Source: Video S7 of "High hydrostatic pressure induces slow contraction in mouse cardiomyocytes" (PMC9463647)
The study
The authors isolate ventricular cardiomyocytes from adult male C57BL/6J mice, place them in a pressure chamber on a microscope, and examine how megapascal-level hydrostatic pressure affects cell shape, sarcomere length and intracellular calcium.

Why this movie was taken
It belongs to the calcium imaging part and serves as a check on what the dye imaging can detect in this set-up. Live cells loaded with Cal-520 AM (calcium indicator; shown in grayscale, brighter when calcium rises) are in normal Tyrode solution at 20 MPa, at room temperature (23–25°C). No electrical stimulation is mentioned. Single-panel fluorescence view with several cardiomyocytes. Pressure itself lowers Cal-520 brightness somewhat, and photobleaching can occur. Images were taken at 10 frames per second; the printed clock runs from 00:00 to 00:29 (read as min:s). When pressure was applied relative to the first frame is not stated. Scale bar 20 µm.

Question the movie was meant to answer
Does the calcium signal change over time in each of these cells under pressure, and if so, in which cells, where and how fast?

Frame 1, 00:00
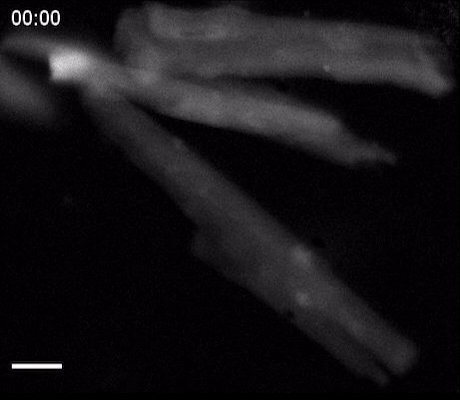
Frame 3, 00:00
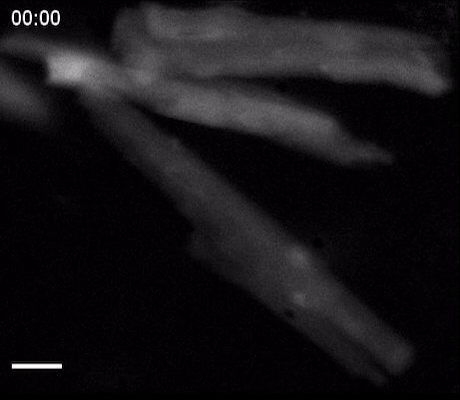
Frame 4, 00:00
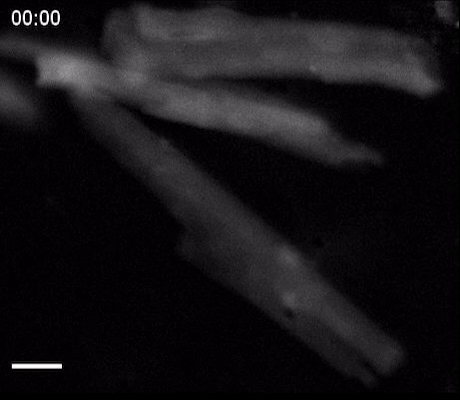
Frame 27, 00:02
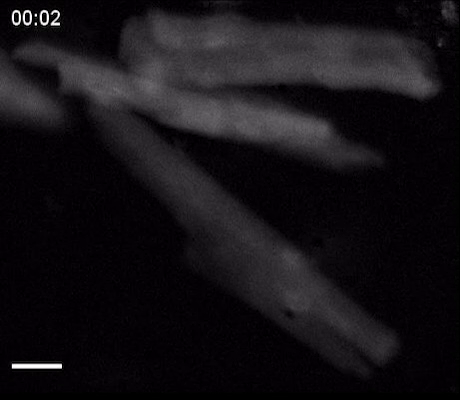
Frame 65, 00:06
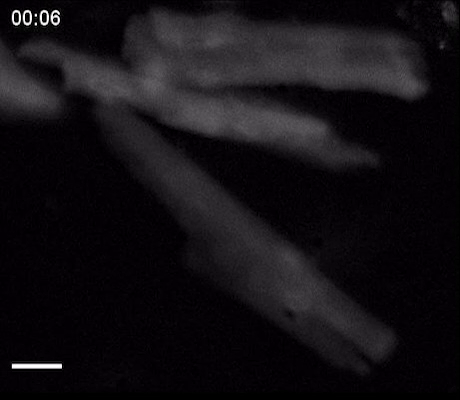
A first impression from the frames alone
Slow, large shortening without a sustained Cal-520 rise, unequal between cells. Frames: the upper myocyte loses roughly a fifth of its length over 29 s and the diagonal one roughly a tenth. Cal-520 shows only brief local events and a slow decline. The upper cell's lower border also advances past a fixed dark speck, which fits widening while shortening more than simple sliding. Established knowledge: resting myocytes normally stay long when cytosolic calcium is low, and a thickening cell should not look dimmer in this kind of image. Inference: pressure may raise cross-bridge attachment at near-resting calcium, or soften or compress an opposing elastic element such as titin or microtubules. The difference between neighbours at the same pressure suggests that each cell's state sets its sensitivity. Tilt or a calcium rise masked by pressure-quenched dye is not excluded.

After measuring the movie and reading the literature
Heart cells under pressure slowly shorten without calcium rise
Under 20 MPa water pressure, two of two heart muscle cells that show no lasting calcium rise slowly shorten in view, and one of them clearly widens, which is the main result that the source paper already reports.

What cannot be tested comes first: this movie has no sarcomere signal that was measured, no depth and no ratiometric calcium, so cause and mechanism rest on the source paper.

The observation holds. At 20 MPa, 2 of 2 myocytes named by the first reader shorten in projection. The upper one goes from about 132 to 108 µm, -18%, with a time constant near 12 s, and is still creeping at 29 s. Three edge thresholds agree. It widens 11-22% across its axis while the area of its distal half barely changes, which fits contraction better than tilt. The diagonal cell loses about 12%, but its near end is partly hidden early on, and it does not widen measurably. Tilt is therefore not excluded for that cell. Neither cell shows a sustained rise in Cal-520; the upper loses about half its signal and the diagonal a quarter. The upper cell's tip brightens briefly near frame 37.

Two points in the first reading need correcting. The speck I tracked keeps its pixel while the scene jumps about 10 px, so it is probably in the optical path. The lower border moves partly because the cell turns in the plane.

In other movies, 2 of 2 at 20 MPa without drug shorten (mmc9, mmc5), and mmc9 widens at 6 of 6 positions. Of two low-pressure movies none shortens: mmc2, and mmc10, presumed to be the 0.1 MPa calcium control. The one BDM movie, mmc7, does not shorten.

This is the paper's headline: slow contraction without an acute calcium transient, length 0.83 and width 1.11, shorter sarcomeres and BDM block. It shows unequal cells and names tropomyosin-troponin, titin, microtubules and slow calcium leak. BDM argues against passive softening as the only cause. A small calcium leak hidden by quenching and bleaching stays open. That cell state sets sensitivity is untested with two cells.

One caveat is left over. Fig. S7 calls these two cells 'at rest' and starts at 12 s, after most of the shortening. That is a labelling caveat, not a discovery. Unequal fading does not follow shortening: mmc9 shortened 12.5% with about 6% fading, and the waving cell faded most.

Searches brought up no other cardiomyocyte study at this pressure. The nearest other paper opened, PMC10003533, concerns skeletal muscle, whose resting tension is insensitive up to 10 MPa. A linked notice to the source could not be opened.

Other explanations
1. Out-of-plane tilt: for, no z data, and the diagonal cell did not widen; against, the upper cell widens 11-22%. About 4% for the upper, 15% for the diagonal.
2. Drift, edge threshold or bleaching as the whole effect: against, three thresholds agree and scene motion is mostly in the first second, while shortening runs to frame 299. About 1% for the upper cell; a few per cent for the diagonal, whose early ends are uncertain.
3. Passive softening of titin or microtubules, or compression, as sole cause: against, BDM block and no shortening in mmc7. About 3%; open as contributors, and both are mentioned by the authors.
4. Small sustained calcium rise masked by quenching (13-15% at 20 MPa), bleaching or dye loss: not excluded. About 25% as a contributor to the trigger.
5. Pull or push by the waving neighbour: turns the upper cell around 12-16 s, but length has no matching jump (293 at frame 100, 290 at 120, 287 at 140, 285 at 160). Under 2% as the cause of shortening.

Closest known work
PMC9463647 (source, opened): the same phenomenon, pressure and preparation; left over are only the length curves of these two cells. PMC10003533 (opened in passages): skeletal-muscle pressure review; resting tension insensitive to 10 MPa, submaximal tension potentiated; differs in tissue, isometric force and pressure range. Its insensitivity of resting muscle speaks against softening or direct activation being general. PMC4312577 (not opened, abstract): beating syncytia in a pressure bioreactor.

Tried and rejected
Dark speck as a sample landmark: stays put while the scene shifts, rejected. Line profile for the early upper-cell tip: NaN, replaced by segmentation. Phase correlation of debris in frame 1: unreliable. Moving edge from dimming: rejected by per-frame thresholds. Neighbour's wave as cause: no length step. Widening of the diagonal cell: looked for and not found, while the same kind of measurement found widening in mmc9. Calcium reading of unequal fading: not kept as a finding.

